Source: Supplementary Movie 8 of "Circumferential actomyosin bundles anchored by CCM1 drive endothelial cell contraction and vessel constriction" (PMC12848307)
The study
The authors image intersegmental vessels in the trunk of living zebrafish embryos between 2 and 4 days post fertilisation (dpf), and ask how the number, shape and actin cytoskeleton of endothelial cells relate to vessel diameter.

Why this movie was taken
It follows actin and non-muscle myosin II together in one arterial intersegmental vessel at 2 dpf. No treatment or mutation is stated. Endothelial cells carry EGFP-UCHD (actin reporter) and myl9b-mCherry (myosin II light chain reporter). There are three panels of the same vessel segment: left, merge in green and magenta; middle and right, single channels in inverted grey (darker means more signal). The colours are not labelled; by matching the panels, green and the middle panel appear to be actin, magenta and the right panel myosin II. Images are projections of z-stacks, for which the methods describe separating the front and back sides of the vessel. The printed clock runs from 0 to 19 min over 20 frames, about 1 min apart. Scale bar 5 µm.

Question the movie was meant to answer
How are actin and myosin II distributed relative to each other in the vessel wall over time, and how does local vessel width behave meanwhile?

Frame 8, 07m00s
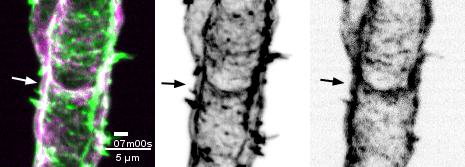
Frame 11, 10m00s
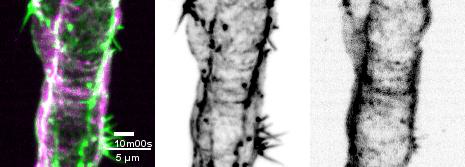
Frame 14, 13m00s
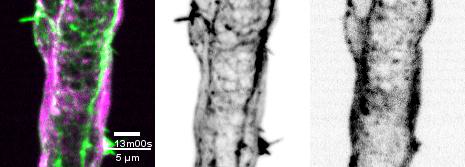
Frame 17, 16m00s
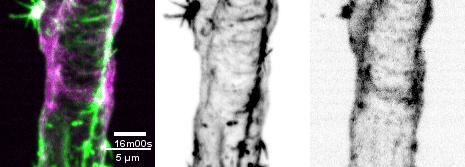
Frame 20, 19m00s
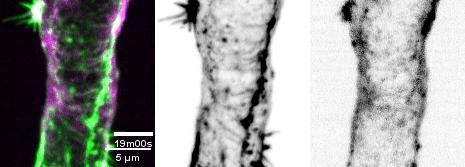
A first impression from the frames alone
A myosin-poor domain with lengthwise actin emerges below a sharp transverse limit. Seen: the lower side walls are strongly Myl9b-positive early and still clear at 10-12 min. By 15-16 min myosin drops on the face and on both walls below roughly one level, while actin there forms lengthwise strands. At 18-19 min the limit shifts and softens. Global bleaching would not give a sharp axial limit. Inference: this could be a local switch from circumferential contractile cortex to axial, low-myosin cortex, or the end of one endothelial cell withdrawing from an overlap to expose a cell with less myosin. Either would mean neighbouring stretches of one vessel can differ in actomyosin state and change within minutes.

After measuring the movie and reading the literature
Vessel walls lose myosin along one short stretch
In one movie of one zebrafish artery, both side walls of a short stretch lost about half of their myosin signal within two to three minutes while the walls just above kept more of theirs for a few minutes; the change is in the images, but whether it is local relaxation, a cell border or an effect of how the vessel was projected is untested.

Three tests that the claim needs could not be run: a second vessel with myosin over time (0 of 5 other movies has one), a cell-border marker, and the raw stack with the rear half of the vessel. What follows is one event in one vessel.

A vessel narrows where its cortex pulls, so a wall that drops its myosin beside one that keeps it would matter. In the lower third, Myl9b fell between frames 14 and 17 from 166 to 69 in the left wall and from 141 to 71 in the right, while the walls just above went from 153 to 118 and from 168 to 163. The lower-to-upper ratio halved on 2 of 2 walls, well beyond the changes starting in frames 1-10. Uniform fading cannot make this.

Much of the description does not hold. The front face shows no such late local loss; its step is the old edge of the band. The wall limit spreads over about 2-5 um where it can be fitted and weakens by frames 19-20, when the ratio is back to 0.83 on the left and 0.68 on the right. Lengthwise actin peaks at frames 15-16 but begins earlier and also rises above. A similar, reversible fall occurs in the upper-left wall at frames 7-10.

The cause is untested. Outline and actin detail remain, so the segment did not simply leave the focal range. Local relaxation fits the close timing of most lower rows on both walls and the retained actin. Against it, the right wall shows an ordered upward spread between rows 96 and 132, about 1.4 um per minute, as a withdrawing cell edge would; the left wall does not. The left wall also gains actin, and an actin line curves to the edge where its myosin strip ends. Re-widening is small and depends on the channel used. The front/back split rests on a manually chosen plane, so a lost rear membrane is possible too. Relaxation is slightly ahead of a cell border, and projection remains open.

The paper shows the 16 min state in Fig. 5a without remark, quantifies only the band, and shows myosin falling after constriction in many traces. Pulsatile local myosin is known at endothelial junctions. A limited search found no axial wall domain. This is a modest lead: known myosin turnover, seen once in a new arrangement.

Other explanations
1) Cell border or overlap, a myosin-rich cell behind the face ending or withdrawing (about 35%). For: the magenta outer strips in frames 12-16 are actin-poor and lie outside bright actin lines; in frames 16-18 an actin line curves to the left outer edge where the strip ends; left actin rises as myosin falls; the right wall has an upward spread; cells overlap in 2 dpf aISVs (Fig. 3a, Movie 1). Against: no sweep on the left; no actin gain on the right; rearrangements in Fig. 3 are over hours.
2) Projection: tilt, rotation or changed front/back split drops a myosin-rich rear membrane (about 20%). The split uses a manually chosen z-plane and a hand-traced spline. For: near-simultaneous change on both walls; a comparable reversible change upper left at frames 7-10. Against: outline width and actin sharpness kept, which excludes loss of the whole segment but not of the rear membrane.
3) Bleaching, drift or display alone (about 3%). Total signal fades, but the lower/upper ratio halves in three frames and the right-side knob stays near row 145.

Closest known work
Nearest: PMC12848307 (source, opened): same vessel; myosin falls after circumferential bundles and actin patterns mix along a vessel. Left as new: an axial limit in wall myosin, seen once.
PMC11564304 (opened, passages): pulsatile local enrichment of Myl9a-GFP along zebrafish endothelial junctions, with actin. Same: local myosin changes in time-lapse. Differs: junction rings during anastomosis.
PMC6105311 (opened, passages): heterogeneous circumferential actomyosin and pulsatile contraction in aortic cells forming blood stem cells. Different event.
PMC6119192 (opened, passages): oscillating junction-based lamellipodia in cell rearrangement; relevant to the overlap rival; the passages read show no myosin domain.
PMC6240100 (abstract only): PI3K limits endothelial actomyosin contractility via myosin phosphatase.
PMC4759631, PMC5865161 (abstracts only): basal myosin oscillation in Drosophila follicle cells.

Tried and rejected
Uniform bleaching: rejected for the walls. Loss of the whole lower segment from depth: outline and actin detail kept. Myosin loss confined to the lower face: not found. Actin switch timed to the myosin loss: not found, it starts earlier and also occurs above. Overall upward sweep: not found over rows 96-160, but present on the right wall over rows 96-132; my earlier statement of no ordered sweep on either wall was too strong. Lasting sharp limit: contrast weakens by frames 19-20. Caveats: 8-bit clipped display images; widths differ with the channel used; one vessel.

